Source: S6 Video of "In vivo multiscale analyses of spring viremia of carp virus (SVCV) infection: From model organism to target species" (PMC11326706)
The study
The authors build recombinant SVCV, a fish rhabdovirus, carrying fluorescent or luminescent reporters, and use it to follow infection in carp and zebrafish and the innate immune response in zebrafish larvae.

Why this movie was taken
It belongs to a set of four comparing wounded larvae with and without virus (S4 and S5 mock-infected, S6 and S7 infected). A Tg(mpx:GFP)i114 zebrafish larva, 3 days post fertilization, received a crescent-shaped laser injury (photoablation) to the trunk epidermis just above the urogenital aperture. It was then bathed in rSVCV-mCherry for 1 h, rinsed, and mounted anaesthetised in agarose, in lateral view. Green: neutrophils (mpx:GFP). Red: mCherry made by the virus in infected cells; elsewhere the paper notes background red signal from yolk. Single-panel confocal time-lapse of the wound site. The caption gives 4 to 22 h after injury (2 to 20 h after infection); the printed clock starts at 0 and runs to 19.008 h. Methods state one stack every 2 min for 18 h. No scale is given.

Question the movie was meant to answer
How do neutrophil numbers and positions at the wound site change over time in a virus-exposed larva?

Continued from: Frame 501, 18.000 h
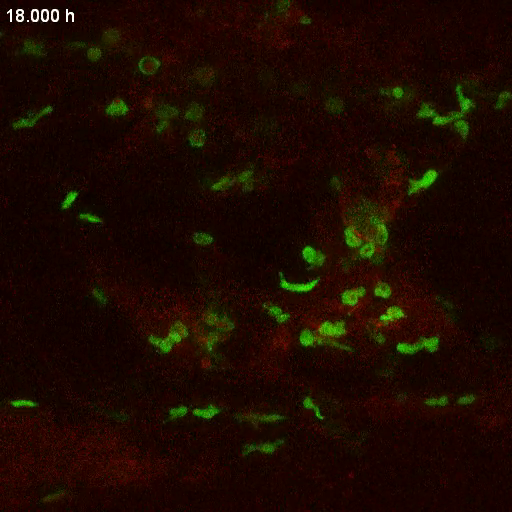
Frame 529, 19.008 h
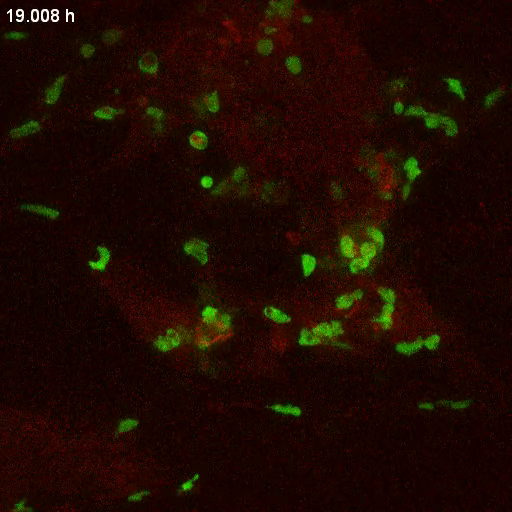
About 23 h after injury by the printed clock, the wound still holds old neutrophil clusters and roaming cells keep visiting, so clearance is incomplete when the movie ends. Only about a third of the imaged GFP area remains on the original cut, against four fifths at the start. The ventral cluster's neutrophils and mCherry-channel rim sharpen together by 18.5 h, so they had left focus rather than died. The caudal wedge likewise shows four or five rounded neutrophils with less haze, so focus may explain part of its apparent breakdown, although new arrivals are possible.

A small, bright round GFP body reappears where the carrier's partner had faded. Still round and hardly displaced after more than an hour, it may be a dying cell. The curved neutrophil crosses the enclosed skin rostrally and probably meets a resident near 18.5 h. A branched cell then moves on towards the rostral edge, while the triangular neutrophil remains alone.

On the dorsal arm, two neutrophils still enclose mCherry-channel signal. Traffic ventral to the yolk extension peaks, then thins. Diffuse dorsal mCherry-channel signal more than doubles over local background in the last 40 min, as the focus shifts again. That is probably mostly optical, and infection remains undemonstrated about 21 h after exposure.

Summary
In zebrafish generally, damaged skin releases attractants that recruit neutrophils, which engulf debris, then die or leave; after tail-fin cuts, recruitment runs to about 6 h and resolution from 6 to 24 h (PMC6684839). Here recruitment is already advanced at clock 0 (about 4 h after injury): several dozen mpx:GFP neutrophils pack the cut, with about 80% of the imaged GFP area. That share falls steadily to 30–40% by 15 h, while total GFP area drops only about 10%, so neutrophils mainly disperse into surrounding tissue. Rounded residents stay on the cut as motile cells roam inside and around it. Gatherings at the ventral-caudal bend form and disperse within minutes to about an hour (2.4–3.1, 9.9–10.9, 12.1–12.6 h), like the transient swarms described at zebrafish tail-fin wounds (PMC8298094). The caudal wedge and ventral cluster persist in some form to 19 h; their fading near 17–18 h is largely a focus loss. Rounded neutrophils on the dorsal arm enclose mCherry-channel bodies, consistent with phagocytosis. Clearance is incomplete at the end, and no infected cell is convincingly identified.

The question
Largely answered for this larva. GFP area, a proxy for number, rises about 10% by 3–4 h, stays near its starting value to 14 h and ends slightly lower. On the cut it falls by more than half, while the enclosed skin's share roughly triples by 13 h and cells also accumulate ventrally and caudally. Packed clusters and focus changes prevent exact counts, and arrival cannot be separated from departure. The other movies do not single out virus as the cause: in mock S4 the share on the cut falls from 72% to about 30% and many neutrophils remain, in mock S5 (a smaller response) about 70% of GFP area is lost, and infected S7 resembles this larva. With two larvae per group, mock variation is as large as any virus effect.

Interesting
First, neutrophils enclose mCherry-channel bodies, and at 14.0–14.1 h a mobile one appears to acquire an inclusion, then carries it to a neutrophil that seems to break up and shrink (15.3–17 h). Mock S5 also has mCherry-channel bodies among its rounded neutrophils, so debris is the simplest content. Spectral imaging and staining for viral protein and lysosomes would discriminate.

Second, neutrophils repeatedly travel dorsal to the yolk extension (for example 10.4 and 12.9 h), with nearly equal rostral and caudal steps over the whole movie. This is a two-way shared route, not a demonstrated exit. Separately, rows of dots lasting one frame (4.6, 4.7, 6.3 h) are probably single fast cells, perhaps circulating. A vascular reporter with photoconverted wound neutrophils would test both.

Third, diffuse mCherry-channel signal dorsal to the wound rises from about 10 h to 15 h, eases, and jumps at the end. The final jump accompanies a focus shift, and mock S4 shows a strong late diffuse rise ventral to its own wound, so autofluorescent injured tissue and optics are sufficient explanations. By 15 h, however, the brightened area is larger in both infected larvae than in either mock, so weak infection is not excluded. A reporter-free virus and in situ hybridization for viral RNA would separate these.

